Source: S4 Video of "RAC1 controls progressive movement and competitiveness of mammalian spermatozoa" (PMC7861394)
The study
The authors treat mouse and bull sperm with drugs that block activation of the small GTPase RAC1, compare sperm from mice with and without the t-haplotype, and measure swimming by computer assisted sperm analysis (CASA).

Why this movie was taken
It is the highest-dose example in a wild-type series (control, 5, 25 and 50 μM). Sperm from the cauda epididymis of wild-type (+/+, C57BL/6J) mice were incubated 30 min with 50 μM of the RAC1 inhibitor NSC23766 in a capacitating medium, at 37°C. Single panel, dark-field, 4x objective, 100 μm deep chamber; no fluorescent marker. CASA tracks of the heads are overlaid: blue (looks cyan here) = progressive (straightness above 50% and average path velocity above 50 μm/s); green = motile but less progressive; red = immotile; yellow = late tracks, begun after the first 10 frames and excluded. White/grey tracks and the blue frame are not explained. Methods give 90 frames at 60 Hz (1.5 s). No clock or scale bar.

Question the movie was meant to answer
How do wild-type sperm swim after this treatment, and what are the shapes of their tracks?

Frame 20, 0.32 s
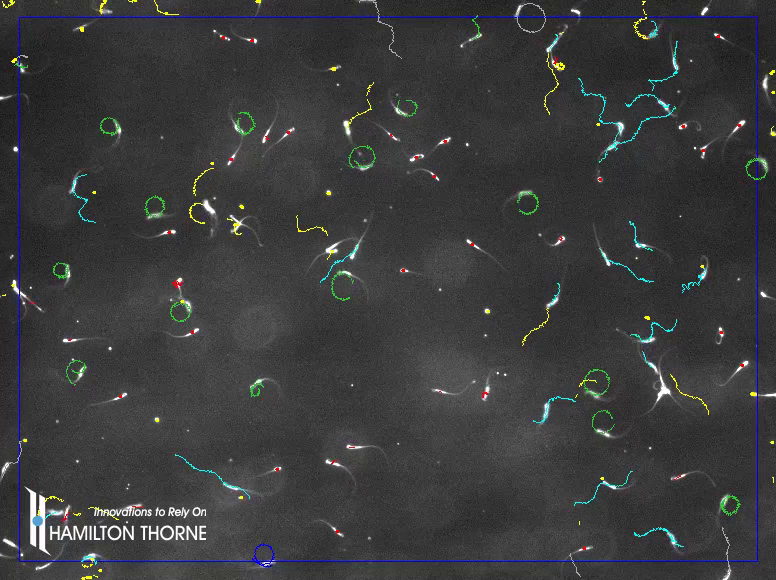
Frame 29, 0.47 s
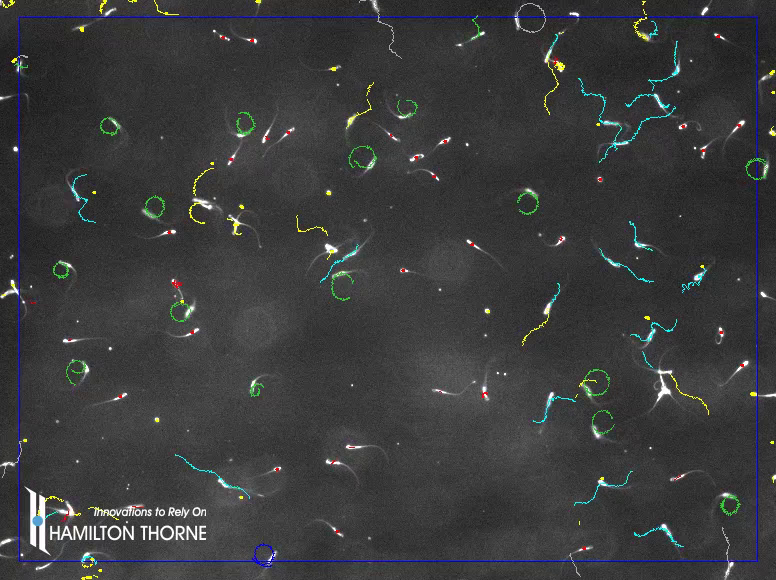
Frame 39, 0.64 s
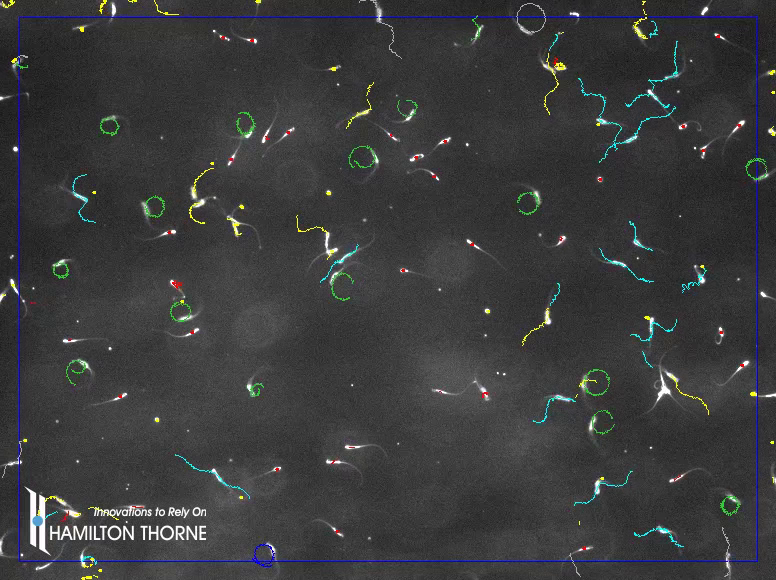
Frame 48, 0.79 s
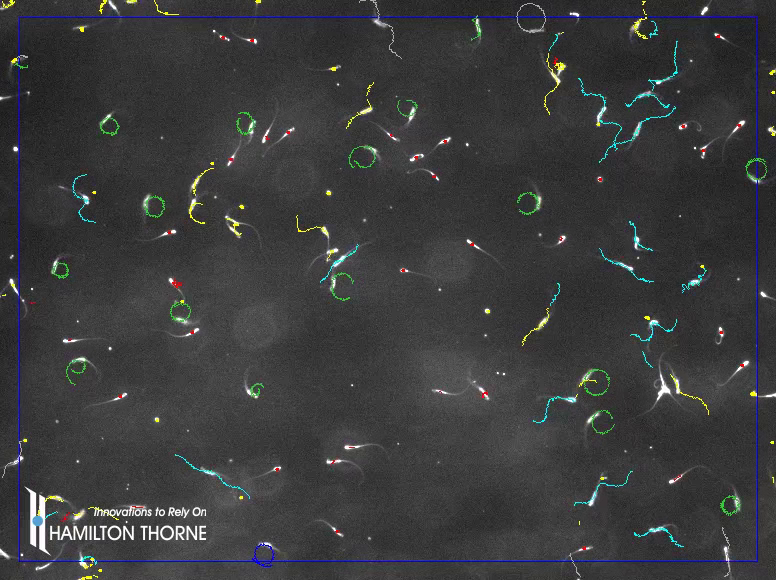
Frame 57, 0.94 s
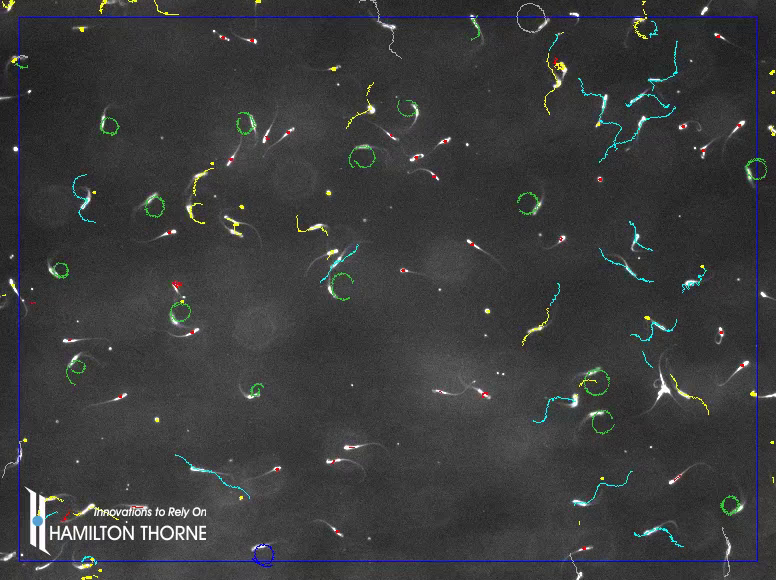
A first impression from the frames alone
Zigzagging sperm turn at least as fast as circling ones, so the two groups may differ in how often the turn reverses and not in beat bias. By eye, the zigzag cell swings through about 100 degrees between roughly 0.29 and 0.51 s, about 120 degrees the other way between 0.72 and 0.94 s, and about 110 degrees back between 1.06 and 1.42 s. That is roughly 300-500 degrees/s. The circling cells complete about 0.8-1.4 loops in 1.5 s, or about 190-340 degrees/s, without reversing. If circling came only from a more lopsided beat, circling cells should turn faster than progressive ones, and this cell does not fit that. Inference: both classes may share a similar one-sided beat, and circling cells may simply fail to roll or to switch sides. This would move the likely drug target from waveform symmetry to rolling or side-switching. The angles are rough and come mainly from one zigzag cell.

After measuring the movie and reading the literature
Circling sperm may be zigzag sperm without reversals
In one short movie of mouse sperm given a RAC1-blocking drug, 17 sperm circled without ever reversing their turn and 8 swam sinuous paths that flipped side about every 0.3-0.4 seconds; the two groups could share the same underlying turning strength, but that was not proven and the cause of the flipping was not seen.

What is untested comes first: rolling, flagellar curvature and RAC1 itself were not measured, and the one sign of rolling I tried, head brightness at reversals, was inconclusive (1.10 times baseline, expected SD 0.075, 18 events).

Wild-type mouse sperm given 50 uM of a RAC1 inhibitor swim in circles or along paths that bend alternately left and right. The first reader proposed that both turn equally hard and differ in how often the turn changes side.

The named zigzag cell is real. Its axis swings about 110 degrees, then about 145 degrees back, at roughly 260 and 345 degrees/s (half the frames usable, third swing by eye only). Seventeen of 25 usable tracks circle at a median 255 degrees/s without reversing. So this one cell turns at least as fast as a typical circler.

The group does not. The other eight sinuous cells give 201, 129 and 105 degrees/s at three smoothings, always below circlers, and their in-arc rates are also lower. Smoothing, however, erases turning near each reversal. Mirroring the 17 circling tracks every 0.3 s and measuring them the same way gives 201, 132 and 88 degrees/s; every 0.4 s gives 183, 137 and 108. Equal underlying turning is therefore compatible with the data but not proven: the interval is free and no single value matches rate, arc length and straightness exactly.

Non-reversing tracks number 0 of 14 in control, 1 of 13 at 5 uM, 6 of 16 at 25 uM and 17 of 25 at 50 uM, one movie per dose. Among cells that do reverse, intervals do not lengthen steadily with dose, contrary to the prediction.

A shared, unchanged beat is not supported. The paper's S1 Table reports higher beat cross frequency and smaller head displacement. High-frequency head motion peaks at 22-29 Hz in 16 of 17 circlers but only 4 of 8 sinuous cells, with aliasing possible at 60 frames/s. A waveform change, as in circling Kif9 mutant sperm, remains nearly as likely as failed rolling.

The mechanism itself is published: mouse sperm with an asymmetric beat go straight when they roll, circle when they do not, and flip circling direction when they roll rarely (PMC4354980). Circling both ways here (7 and 10 cells) fits. The source paper reports circular tracks but, in the parts I read, no turning rate, reversal or rolling. What is left as new is small: a possible shared turning rate and a count of non-reversing cells per dose. High-speed imaging of head orientation would decide.

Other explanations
1) The waveform changes as well as, or instead of, reversal; about 38%. FOR: S1 Table has beat cross frequency rising 26.9 to 39.9 per s and lateral head displacement falling 10.2 to 8.0 um; circlers' head motion peaks at 19-29 Hz in 17 of 17, whereas sinuous cells in S4 have their main peak above 15 Hz in only 2 of 8 and controls in 2 of 17 (near the 30 Hz limit, so aliasing is possible); turning rate of all motile cells rises with dose at each smoothing (160 to 237, 73 to 213, 38 to 201 deg/s), which meets the first half of the reader's refutation rule. AGAINST: part of that rise follows simply from not reversing. Mean curvature per beat is untested.
2) The zigzag is the slow flagellar bend itself, so the two rates are not comparable; about 10%. FOR: a midpiece bend precedes corners, and the main head-motion peak is 3-5 Hz in 5 of 8 sinuous cells. AGAINST: by eye the tail moves several times along one arm in 1 cell; 4 of 8 show a secondary 22-28 Hz peak.
3) Wall trapping or light tethering prevents rolling; about 5%. Circlers advance at about 42 px/s and sinuous cells at about 40, against tethering; depth is unknown, so wall trapping is untested.
4) Overlay or tracking artefact; about 2%. Both motions are seen in the raw heads.

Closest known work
Nearest: PMC4354980 (opened). Mouse sperm that do not roll swim circles, with direction set by which cheek faces up (over 50 cells); rolling lets an asymmetric beat give a straight path; sparse rolling flips the circling direction. SAME: the mechanism proposed here. DIFFERS: no RAC1 drug or dose series; roll attempts there follow the beat, at about 6-9 Hz. LEFT AS NEW: only the measurement that drug-treated circlers and sinuous cells could share a turning rate, and the count of non-reversing cells per dose.
PMC7136151 (opened): Kif9 mutant mouse sperm circle, with lower velocities and one-sided bending; supports the waveform rival.
PMC8387022 and PMC11809349 (search abstracts only): rolling lets sperm with an asymmetric beat progress.
PMC7861394 (source, opened).

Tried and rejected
Two blob-linking trackers broke zigzag tracks and were replaced by mean-shift tracking. Tracks that jumped between cells or looked unreliable were excluded by eye (9 in S4, 3 in S1, 1 in S2, 5 in S3); some are real motile cells, so the fractions are approximate. The automatic head track of the named cell was rejected for segmentation. Head brightness as a sign of rolling: inconclusive at reversals; slow variation was larger in sinuous cells (0.22) than circlers (0.15) but also 0.17 in controls and 0.19 in 25 uM sinuous cells, and overlay and crossings confound it. Graded lengthening of reversal intervals with dose: not shown. One image strip was miscentred for the circler.

